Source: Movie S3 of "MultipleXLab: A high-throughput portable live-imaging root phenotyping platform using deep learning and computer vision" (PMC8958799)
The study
The authors build a low-cost, portable imaging system from a consumer digital camera, a macro lens and a motorised rail, later expanded to many plates, and test what it can record in living plants and their surroundings.

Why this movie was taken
It is part of the tests of the single-plate setup on soil-grown roots. Tomato (Solanum lycopersicum) was grown in a mini-rhizotron: a clear square Petri dish filled with soil and covered with a 100 µm nylon mesh, which keeps roots on the surface where they can be seen. The camera was used horizontally. This is ordinary colour macrophotography with no fluorescent marker; colours are those of the specimen and lighting. The woven grid is probably the nylon mesh. The opening frame has a 0.5 mm scale bar; the last is dark, probably a fade, so the file may join several clips at different magnifications. Frame interval and playback speed are not stated.

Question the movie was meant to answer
What can the setup resolve of living soil organisms around roots, and how do they move and behave there?

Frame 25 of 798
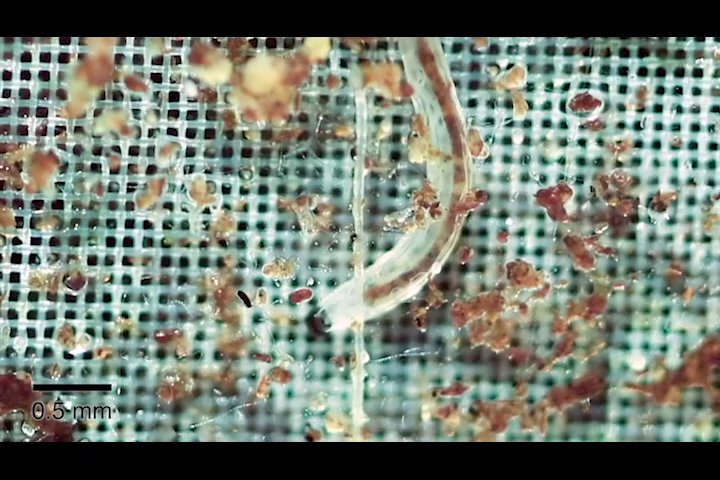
The system is a small soil food web living on a tomato root mat: plant roots, organic particles, the microbes that decompose them, and the animals that graze there. In such soils generally, roots leak sugars and shed cells, bacteria and fungi grow on these and on decaying matter, and small invertebrates eat the microbes, debris and sometimes the roots, returning nutrients to the soil. The mesh confines this community to a surface where the camera can follow it, and the movie asks which animals can be resolved and how they move and feed.

One animal dominates now: a legless-looking, worm-like body about 0.3 mm wide, with more than 2 mm in view. Its transparent body wall exposes a brown gut, so it has probably been swallowing soil or detritus like the brown aggregates around it. A small dark cap at its lower end is probably a hardened head capsule, which together with the clear body suggests a fly larva, perhaps a fungus gnat, rather than a nematode or earthworm. It lies bent against a pale strand some 60 µm thick, possibly a fine root, though a fibre is not excluded. Thinner filaments nearby could be hyphae or root hairs. This single frame shows posture and gut filling, but not yet crawling, feeding or peristalsis.

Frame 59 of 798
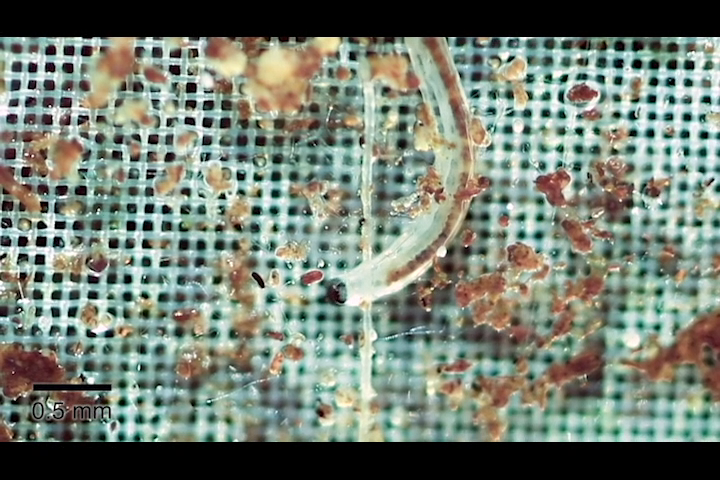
The larva is moving its head while most of its body stays put, which looks more like probing than crawling. After allowing for a drift of the whole scene, the head swings about 0.1 mm relative to a neighbouring soil particle, but the bend of the trunk keeps its place among the same aggregates. A pale rim stands out behind the dark cap early on, and later the cap shows as a rounded, glossy structure, so the head has probably tilted or turned in its soft collar, though refocusing may add to the change. The glossy, sharply bounded cap strengthens the reading of a hardened head capsule on a fly larva.

The trunk is not idle. Two thin, glassy rims slide tailward over the gut, covering about 1 mm of body. Where they reach the mid-trunk, the body wall puckers inward for a few frames and the gut column pinches thin there, then both smooth out. A contraction wave in the body wall is the likeliest cause, with the rims as edges of the water film or skin folds it pushes along; a tiny transparent worm slipping over the larva is not excluded. The wave moves no part of the animal forward, so it may be bracing or fluid shifting rather than a crawling stride. No food is seen being taken.

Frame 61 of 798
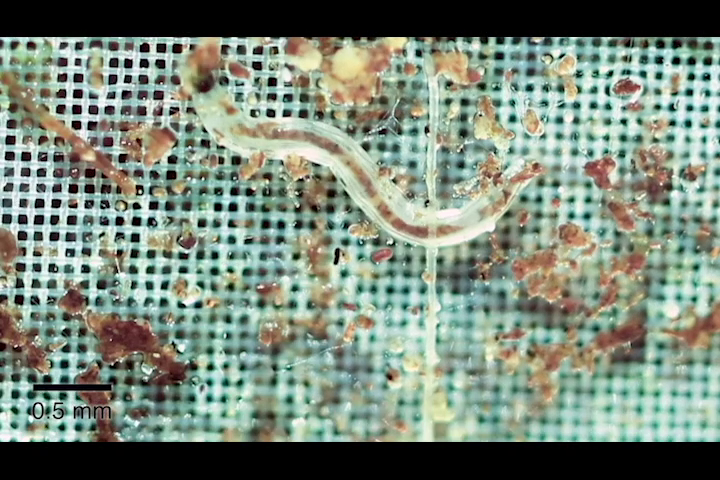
The larva has crawled head-first, so the earlier probing came before real travel. Relative to the surrounding particles, the dark head end is now about 1.7 mm further on, apparently against a brown aggregate. The tapered rear lies among the aggregates where the mid-trunk had been, so the body has largely followed its own path. The abrupt jump suggests a time gap, so no speed can be read from it.

The whole animal, about 2.7 mm long, is now in an S-shaped posture. Without legs, such larvae generally advance by squeezing body fluid forward with their muscles and bracing against the substrate; no contraction wave is captured here. The pale strand crosses in front of the gut and has not shifted, so the larva is probably passing beneath it, perhaps using it for purchase.

The gut contents lie centrally again, in brown stretches separated by paler gaps. This could reflect separate meals or gut-wall squeezing, and favours body rolling for the earlier off-centre gut. Contact with the aggregate does not establish feeding.

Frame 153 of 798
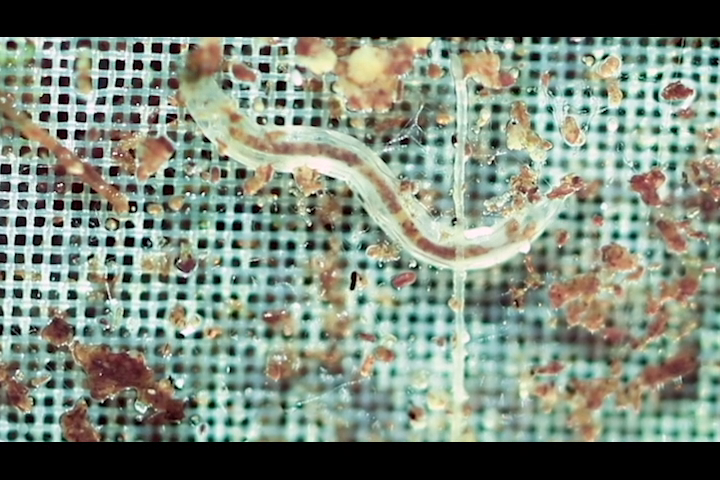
The larva has stopped travelling, and late in the interval it probably defecates. It holds its S-shape, and its apparent growth of about a tenth matches the enlargement of the whole scene. At the rear, a dark plug beneath the tail skin shifts tailward and vanishes from the body; within about six frames a blurred brown piece, absent until then, appears just outside the tail tip and stays there. A separate reddish particle beside the tail lay there before the larva arrived, so it is not the faeces. The hindmost gut is left with a couple of small clumps and a clear stretch behind them, and those clumps then move forward by roughly 0.2 mm as the rear draws in. Hindgut muscle is the likely driver. This returns part-digested material to the decomposers around the root.

The head stays active. Early on, the dark cap slides beneath the brown aggregate, then nods partly back into view several times, about every eight to ten frames, before staying hidden. Such nodding under an aggregate would suit searching or feeding, but no mouthpart movement or swallowing is resolved. Farther forward, the gut column keeps much the same pattern, with no travelling peristaltic wave visible.

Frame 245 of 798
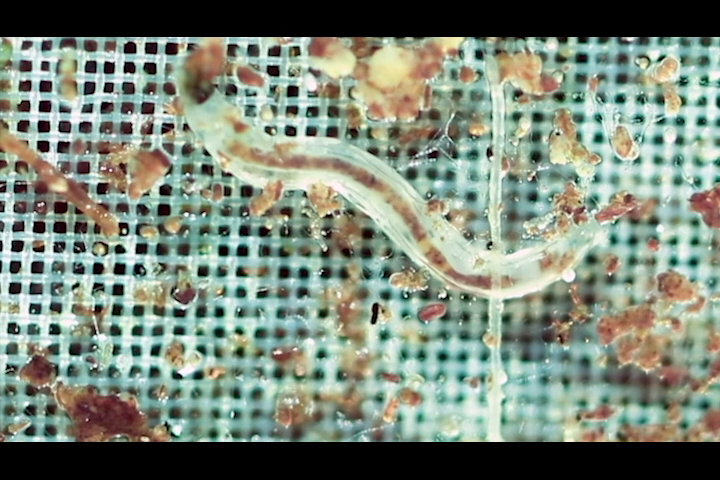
The larva stays anchored and settles into a rhythm of head strokes. After a spell beneath the brown aggregate, the dark head cap pulls back into view and slips away again five times in the second half of the interval, at near-regular spacing of ten to twelve frames. The trunk keeps station against the strand and particles, and the size change matches the enlargement of the scene. Repeated, evenly timed strokes against one aggregate are what scraping or grazing would look like, and fungus gnat larvae feed mainly on decaying plant matter and fungi (PMC4553482). No mouthparts or swallowed particles are resolved, so feeding is likely but not shown.

Before and during the first strokes, thin glassy rims travel headward over the gut, from behind the mid-trunk nearly to its front, about 1 mm. The sweep seen before the larva crawled ran the other way, toward the tail. This may again be a muscle wave shifting fluid, or a small transparent worm on the larva; the frames do not decide. Only slight gut displacement goes with it.

At the rear, the tail tip pulls clear of the reddish particle early. The newly deposited brown piece stays where it was left, and the remaining hind-gut clumps keep their place, so no second expulsion occurs.

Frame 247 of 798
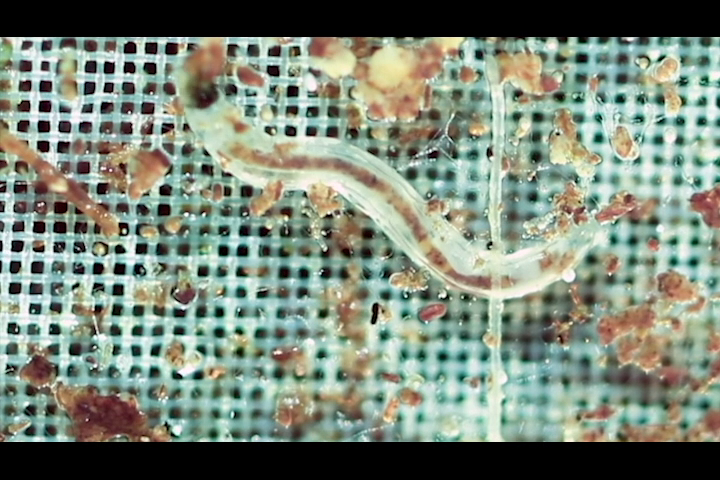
The larva makes another small, quick head stroke while the rest of its body holds still. Over two frames the dark cap slips back toward the neck by roughly 20 µm and shows as a rounder, darker patch beside the brown aggregate. The brown spot in the neck, the front of the gut column and the nearby particles keep their places, so this is neither crawling nor scene drift. Short muscles running from the front segments to the head capsule are probably pulling it back or tilting it within its soft collar.

The stroke comes about ten frames after the last one, so it continues the same rhythm and makes at least six in a row. That regularity strengthens the reading of repeated scraping or grazing over chance probing, although no mouthparts or swallowed particles can be seen. The gut contents do not shift, so no peristalsis accompanies this stroke.

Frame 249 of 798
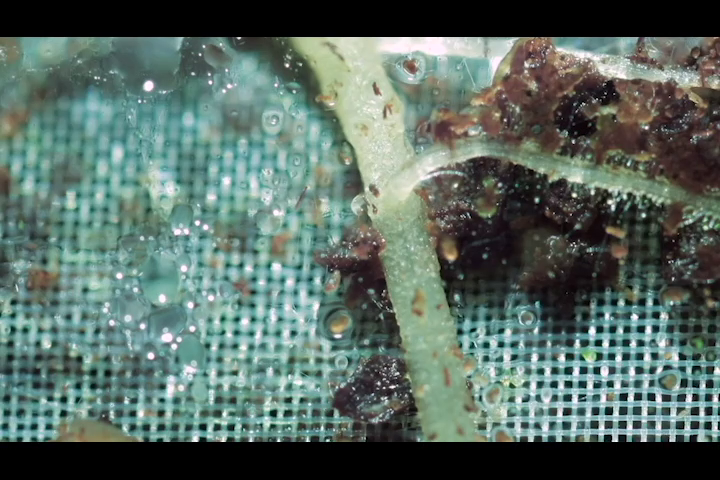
The movie has cut to another part of the root mat, so the larva's absence says nothing about what it did. The subject is now the plant: a thick, pale root, probably tomato, carries a thinner branch that joins it at a slightly swollen base. In tomato, as in other flowering plants, a lateral root starts in the pericycle, deep inside the parent, and pushes out through the cortex, which would produce such a junction.

The branch runs along dark soil and carries short, dense bristles on its exposed side. These are probably root hairs, single epidermal cells that widen the surface for taking up water and minerals. The parent shows none clearly, perhaps because that stretch is older. Clear droplets and films nearby suggest a wet surface where microbes and small grazers could live. Small brown bodies sit within some of them, but whether these are organisms or grains is unresolved. The earlier pale strand lacked such hairs, so its identity as a root remains unconfirmed. No growth or animal movement can be judged yet.

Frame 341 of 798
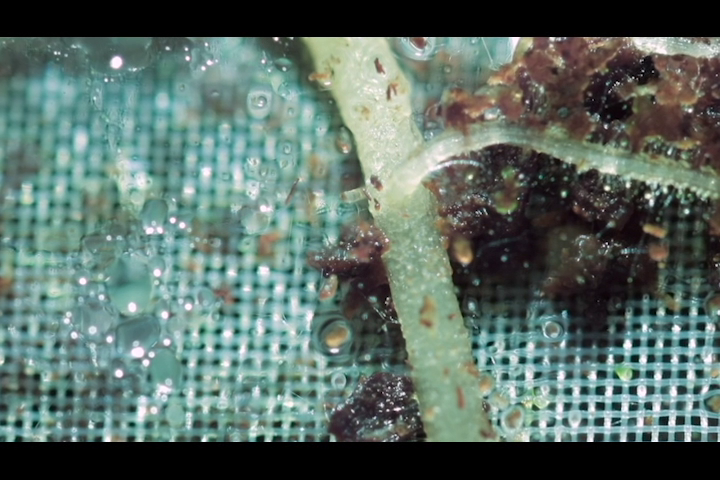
A small, flexible animal is reaching out from behind the parent root, opposite the lateral root's base, in repeated tries. It starts curled down against the root, uncurls and points outward, then curls back into its hook before finally turning its tip toward the viewer and straightening over the mesh as a pale, blunt rod roughly as wide as one mesh opening. A darker tip shows whenever the free end is exposed, and faint cross-bands mark the rod, so this is probably the head end of a small segmented larva swinging about in the wet film. Its rear stays hidden behind the root.

The curling and uncurling rules out an emerging lateral root, which would also begin as a blunt peg but could not fold back. The search-like swings would suit probing for food or a foothold; no feeding is visible.

The plant itself shows no growth. The junction, surface flecks and root hairs keep their arrangement, and the apparent growth of about 15% matches the enlargement of the whole scene. The brown bodies in droplets also stay put, so they show no sign of being active grazers; they could be grains, eggs or resting animals.

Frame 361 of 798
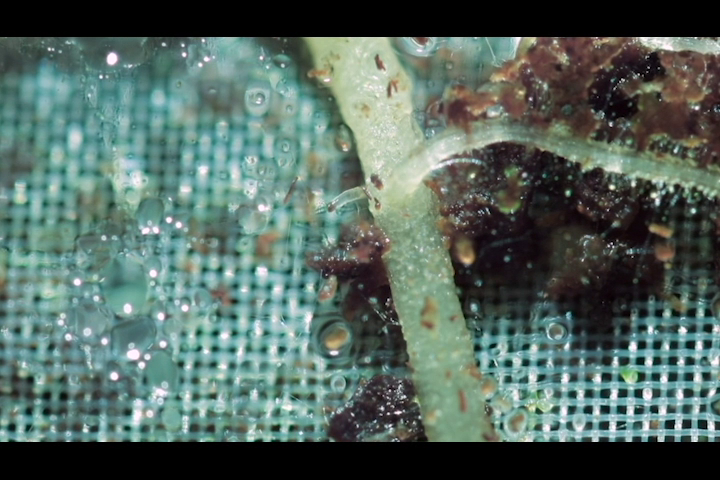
The animal behind the parent root is stretching further out over the wet mesh, now clearly with its darker tip foremost. It holds still at first; then, within about ten frames, the visible part lengthens by roughly two-thirds, a gain of just under one mesh repeat, and turns from a short, pale rod into a clear, gently bent tube. The dark tip glimpsed earlier sharpens into a small, glossy brown cap. This is probably a head capsule, making a small insect larva likely, perhaps of the same kind as the earlier one.

The gain is far too sudden for a growing root. In soft-bodied larvae generally, muscles squeeze body fluid forward to push out the front while the rear stays braced. Here the root hides the rear, so whether the animal is crawling out or only probing is unclear, and no feeding is visible.

The tomato roots and droplet-bound brown bodies keep their arrangement, showing no growth or independent movement.

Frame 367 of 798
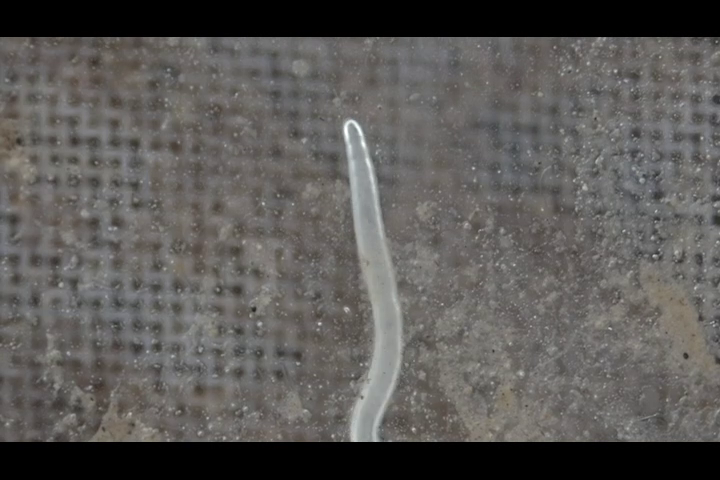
The movie has moved to another place on the mesh, where a single slender, pale body lies over wet, particle-strewn nylon. It is probably a different kind of soil animal, such as a potworm (enchytraeid), a small relative of earthworms that generally eats microbes and decaying matter in damp soil. The smooth body narrows gradually over several body widths to a rounded tip and bends gently behind it, as a soft, fluid-supported body would. Unlike the first larva, it shows no dark head capsule and no brown gut column in the visible part.

A young tomato root tip remains a serious alternative, because roots are also hairless just behind the tip. No segments, bristles, mouth or root cap can be made out to settle it. Quick bending or shortening would favour a worm; slow extension only at the tip would favour a root.

Just before the cut, the small animal behind the parent root stayed stretched out, without clear further advance.

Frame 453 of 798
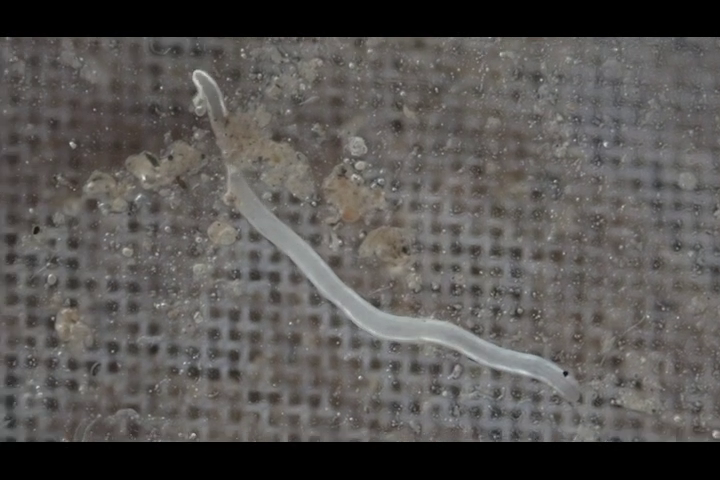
The slender animal is crawling, which rules out a root: one flexible body tapers at both ends, and it turns within a body length. At first the tip already in view slides ahead by about a fifth of a body length. Then the opposite, previously hidden end hooks round and takes the lead, and the first tip is drawn back along the body's path, so the animal has reversed and the first tip is probably the tail. A dark grain on the mesh, only nudged as the worm passes, lies ahead of the new leading end and finishes beside the tail, so the worm has advanced about one body length.

The front steers and the trunk largely follows its bends, a way of threading narrow wet spaces. As it sets off, the body lengthens by about 30% while thinning by about an eighth, so its volume stays roughly constant, as expected when muscle squeezes a fluid-filled body. Potworms have circular as well as lengthwise muscle and can stretch this way; nematodes generally have only lengthwise muscle and change length little. A potworm therefore fits best, although no segments or bristles can be seen.

Late on, the front reaches a brown aggregate, passes apparently beneath its edge, and emerges with a hooked tip beside a clear droplet. This suits exploration or foraging; no swallowing is visible.

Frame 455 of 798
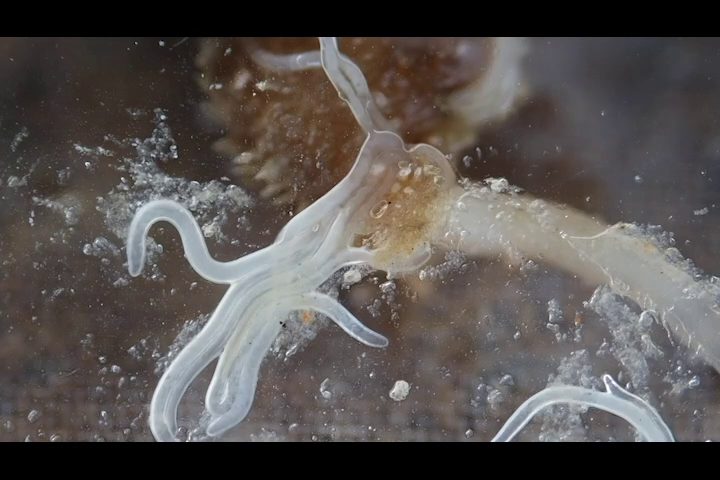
The movie has cut to a gathering of slender, pale worms at the browned end of a root, so no movement can be judged across the join. They resemble the crawler just seen, being smooth, flexible and blunt-tipped with no dark head capsule, and are probably the same kind, with potworm still the best guess. Several bodies lie side by side in a bundle against the brown tissue, while free ends bend outward and one body doubles back in a hairpin; others lie nearby.

The brown region contrasts with the firm, pale root beside it and is probably damaged or decaying tissue. Behind it sits a larger brown body fringed with pale tufts, perhaps a shed tomato seed coat, since tomato seeds are typically hairy (PMC9104524); more pale worms lie across it. In soil generally, dying tissue and spent seed coats leak nutrients and feed bacteria and fungi, which potworms eat along with softened plant matter. Food may therefore have drawn them here, but the clear film webbed around the bundle suggests that moisture and surface tension also hold them together. Neither feeding nor worm-caused damage is shown.

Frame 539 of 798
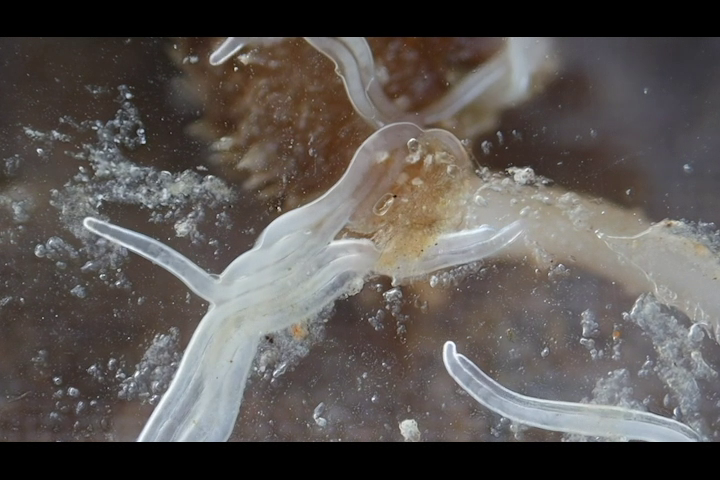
The worms are sliding past one another within the bundle while the group stays at the browned root end. The hooked free end on the bundle's outer side lifts, curls and is drawn in; meanwhile another tip pokes out of the same flank lower down, wavers and slips back. The bundle bulges there midway. Late on, a tapered end pushes out of nearly the same spot, swings, shortens briefly and lengthens again; whether it is one of the same worms is uncertain. On the opposite side, the short free end curls back among its neighbours, while slender bodies slide out past the decaying tissue and along the firm root. On the fringed brown body behind, another worm stretches toward the peak of the water film.

This exchange means the cluster is an active crowd rather than a static clump. Each worm probably pushes with body-wall muscle against fluid pressure, while the shared water film lubricates sliding and pulls stray ends inward. Staying here would suit feeding on microbes and softened tissue, but no swallowing is visible, and the browned tissue shows no clear loss. Nearby, a separate worm stretches forward beside another and finally lifts or bends its tip, probably exploring.

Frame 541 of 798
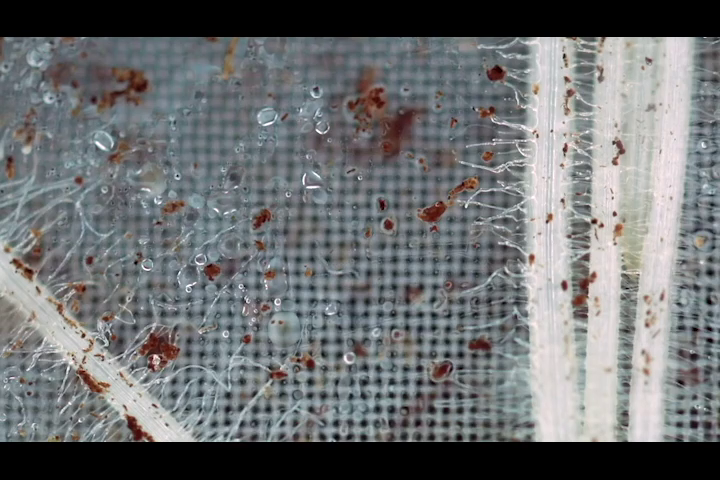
The movie has cut away from the worms to a healthier-looking stretch of the root system, so nothing can be inferred about what they did next. Several firm, pale roots, presumably tomato, run side by side over the mesh, and another crosses nearby. All this tissue lacks the browning seen where the worms gathered.

The epidermis has put out many root hairs, far longer than the bristles on the earlier branch and reaching across several mesh openings. Each is a single cell that generally grows at its tip. Their kinks and curves probably record tips deflected by obstacles or hairs pulled by drying water films. Some span the gap between neighbouring roots, and brown particles cling to hairs and root surfaces, creating sheltered, moist habitat where microbes and grazers could live.

In the water film between the roots, beside a small brown grain, lies a faint, glassy, wavy thread attached to neither root. It could be a small nematode or a detached hair. The oval brown bodies among the droplets could be soil grains or small animals such as mites, but no legs are resolved. No growth or movement can be judged yet.

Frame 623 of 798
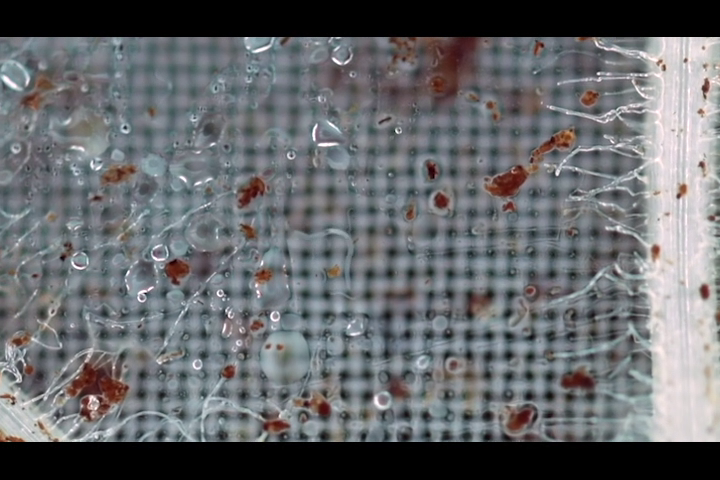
A thin, nearly transparent worm is bending back and forth in the water film between the roots, staying near one small brown grain rather than travelling far. Its faint outline passes from a shallow curve through a tight, roughly V-shaped bend to an S, and ends as a broad hook around the grain. The body is much narrower than a mesh repeat, evenly slender, and shows no head capsule or brown gut, so it is probably a nematode.

Nematodes generally have only lengthwise muscles, which contract on opposite sides against internal pressure and bend the body. In a water film, such bending may give little grip for forward travel. No feeding is resolved.

The roots and root hairs show no growth: their apparent lengthening matches the roughly 1.5-fold enlargement of the scene. The oval brown bodies also keep their places among the particles, which weakens the suggestion of active mites, though resting animals remain possible.

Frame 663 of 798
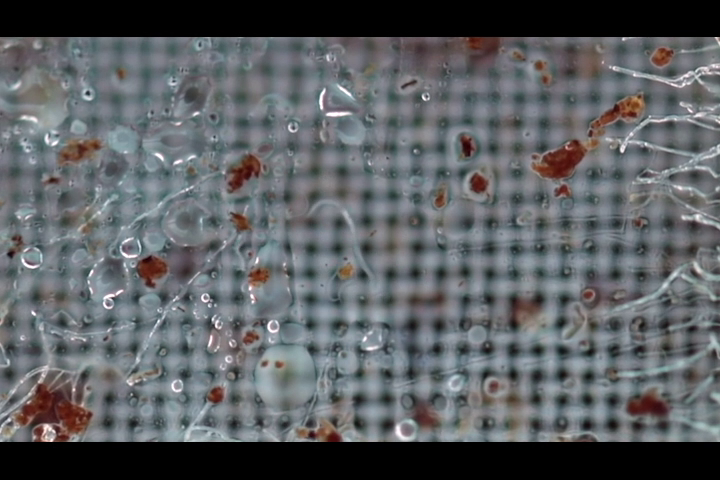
The nematode keeps bending in the water film without going anywhere. Its hook around the small brown grain shrinks to a short visible arc, re-forms, opens into a shallow curve, passes through a long S and ends as a hook again. The same stretch of film holds the body throughout, so this is repeated, reversing bending with little or no net progress, which strengthens the earlier reading of poor grip.

In nematodes generally, muscles along the two opposite faces contract in turn against internal pressure, and travel follows only when a wave passing along the body pushes on something that resists. Here the body probably slips in open water. The missing portion at the short arc may have dipped out of focus. No attachment to the grain or feeding is resolved.

The large, clear rounded body with two brown spots and the curved body near the root hairs stay still, so they may be droplets, resting animals or debris. The root hairs show no growth; the enlarging view accounts for their spread.

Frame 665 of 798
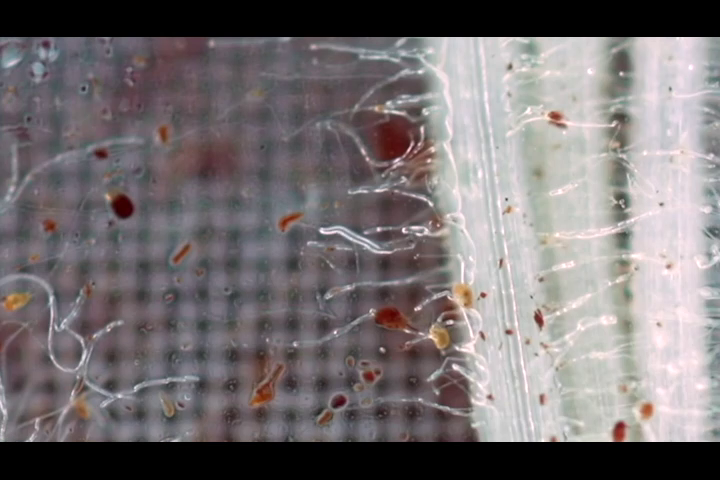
The movie has cut to a mature, hair-bearing stretch of root, so the nematode's disappearance says nothing about its behaviour. Firm, pale roots, presumably tomato, lie side by side. The fine lengthwise lines on the nearest probably mark files of elongated epidermal cells. Single-celled root hairs spread from its edge over several mesh openings, while others cross the faces and narrow gap of the neighbouring roots, enlarging the surface for absorption and holding moisture where small animals can live.

Among these hairs lies one wavy body that is thicker and glossier, evenly wide, and not attached to the root. It may be another small worm; movement would show whether it is or is only a detached hair. Many of the true hairs curl into loops close to the root, probably because their growing tips met an obstacle or a drying film pulled them back. Their interrupted bright stretches could be clinging water or partly collapsed hairs. A branched thread away from the root could be a fungal hypha, though overlapping hairs could look the same.

Rounded brown and amber bodies sit among the hairs, and some resemble mites or eggs; without resolved legs they may equally be soil grains. No movement can be judged yet.

